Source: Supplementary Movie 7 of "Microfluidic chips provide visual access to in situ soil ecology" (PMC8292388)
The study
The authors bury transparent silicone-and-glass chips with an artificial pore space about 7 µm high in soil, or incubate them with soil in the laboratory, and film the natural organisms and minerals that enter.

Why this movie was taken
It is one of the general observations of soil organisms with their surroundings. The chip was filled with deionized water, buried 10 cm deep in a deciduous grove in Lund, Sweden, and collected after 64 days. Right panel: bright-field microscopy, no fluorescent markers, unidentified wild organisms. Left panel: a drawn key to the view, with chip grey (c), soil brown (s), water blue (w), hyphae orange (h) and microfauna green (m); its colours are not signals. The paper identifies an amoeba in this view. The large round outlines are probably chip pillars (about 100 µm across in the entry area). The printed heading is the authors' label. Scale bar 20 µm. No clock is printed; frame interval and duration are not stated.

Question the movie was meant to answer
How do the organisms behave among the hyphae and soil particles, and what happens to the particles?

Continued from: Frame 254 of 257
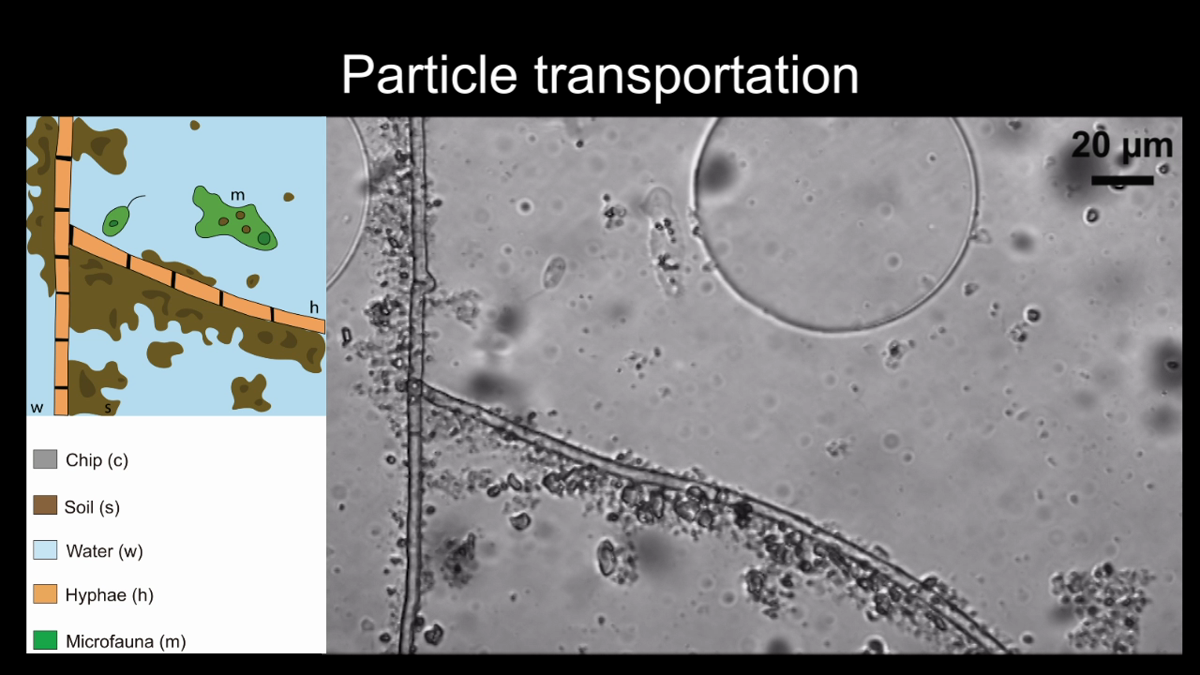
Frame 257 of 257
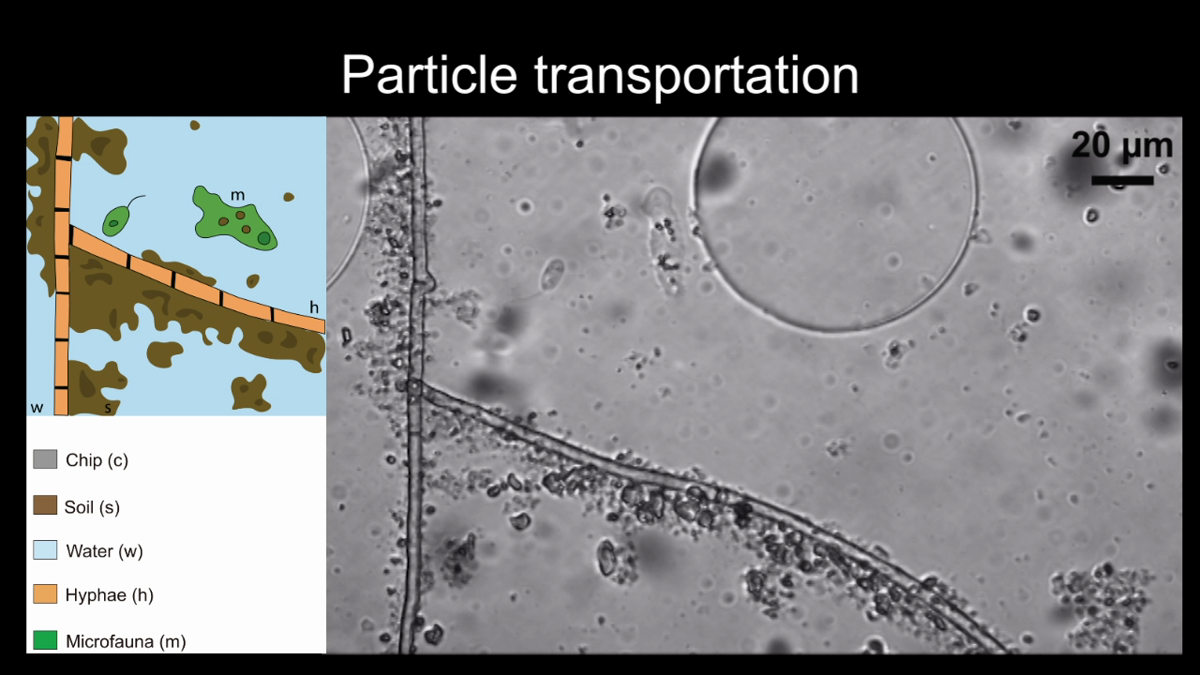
The flagellate barely travels in these last few frames, creeping less than a micrometre along its new course, but its leading thread changes from nearly straight to gently curved, bending farther toward the upright hypha. The nearly still body suggests that the flagellum is bending actively, which adds modestly to the case for steering by the flagellum. What drives the slow gliding remains unresolved.

The amoeba hardly changes over so short a step. Compared with the start, both its clear front and its tapered rear lie between 6 and 7 µm farther along the pillar, so the whole cell has crawled about a fifth of its length. The loose grains behind it have followed by 4 to 7 µm, while particles lying among and ahead of them never moved. The clip therefore ends with the fungus as a fixed scaffold holding particles, a flagellate that explored the pore without visible cargo, and an amoeba that crawled with its granules and drew external grains after it. What links those grains to the cell, probably thin trailing threads or slime, is not visible.

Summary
Hyphae form a fixed scaffold that retains soil grains, while protists use the water between them differently. The amoeba crawls along the pillar with a clear lobe in front. The lobe gains about 2.5 µm by frame 56 and 6.4 µm by frame 172, then stalls and turns blunt while the rear keeps drawing in, reaching 6.6 µm by frame 257. The cell lengthens by about 2 µm and then shortens, ending as long as it began. A loose group of grains 20–30 µm behind it, outside the cell, follows by 4–7 µm.

The flagellate, about 12 µm long, glides slowly with its thread usually in front and three times backs up, swings the thread, then turns its body: beside a dark grain (frames 1–31), at a grain cluster (105–147) and near tiny particles (211–254). It ends about 40 µm from its start with no visible cargo. Beyond the pillar, a third protist about 4 µm long rests beside grains and darts between them (41–56, 110–121, 140–165, 232–257).

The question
Largely answered. The amoeba transports particles in two ways. Outside the cell, the trailing grains move steadily in the amoeba's direction at about the pace of its rear (frames 1–257), although particles lying among them stay fixed. Free specks beyond the pillar drift roughly the opposite way, so a common water current is unlikely. Inside, rear granules move up to about 7 µm forward and bunch against stationary middle ones, and one granule travels about 4 µm from the middle to the front group (223–257). Almost all other grains, including those along the hyphae, stay put. Whether the internal granules are soil, food or the cell's own inclusions is not shown, nor is uptake or release.

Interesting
1. The amoeba seems to tow grains it does not touch visibly (frames 1–257). Trailing filaments occur at the rear of some amoebae (PMC9307759), and *Dictyostelium* carries adhering microparticles (PMC6364505), so sticky threads or slime are likely; flow induced by the cell in the shallow chamber is the main alternative. The joint movement is fairly certain, the link is not seen. Test by staining surface polysaccharides, adding fluorescent beads and cutting behind the rear with a laser.

2. The flagellate re-aims its flagellum before its body follows (10–31, 121–147, 225–254), yet backs up with the thread still pointing forward (105–117, 211–223). The order is well supported. Gliding single-flagellum *Chlamydomonas* normally goes only flagellum-first (PMC3679542), so backing up needs another explanation. Test with high-speed phase contrast, beads on the flagellum and dynein inhibitors.

3. The amoeba's front and rear advance out of step (compare frames 118–172 with 172–257), and large granules stay out of the clear lobe. An actin-rich front may exclude them while contraction gathers them at the rear; the mechanism is a guess. Test with actin and myosin labels and inhibitors in a cultured isolate.

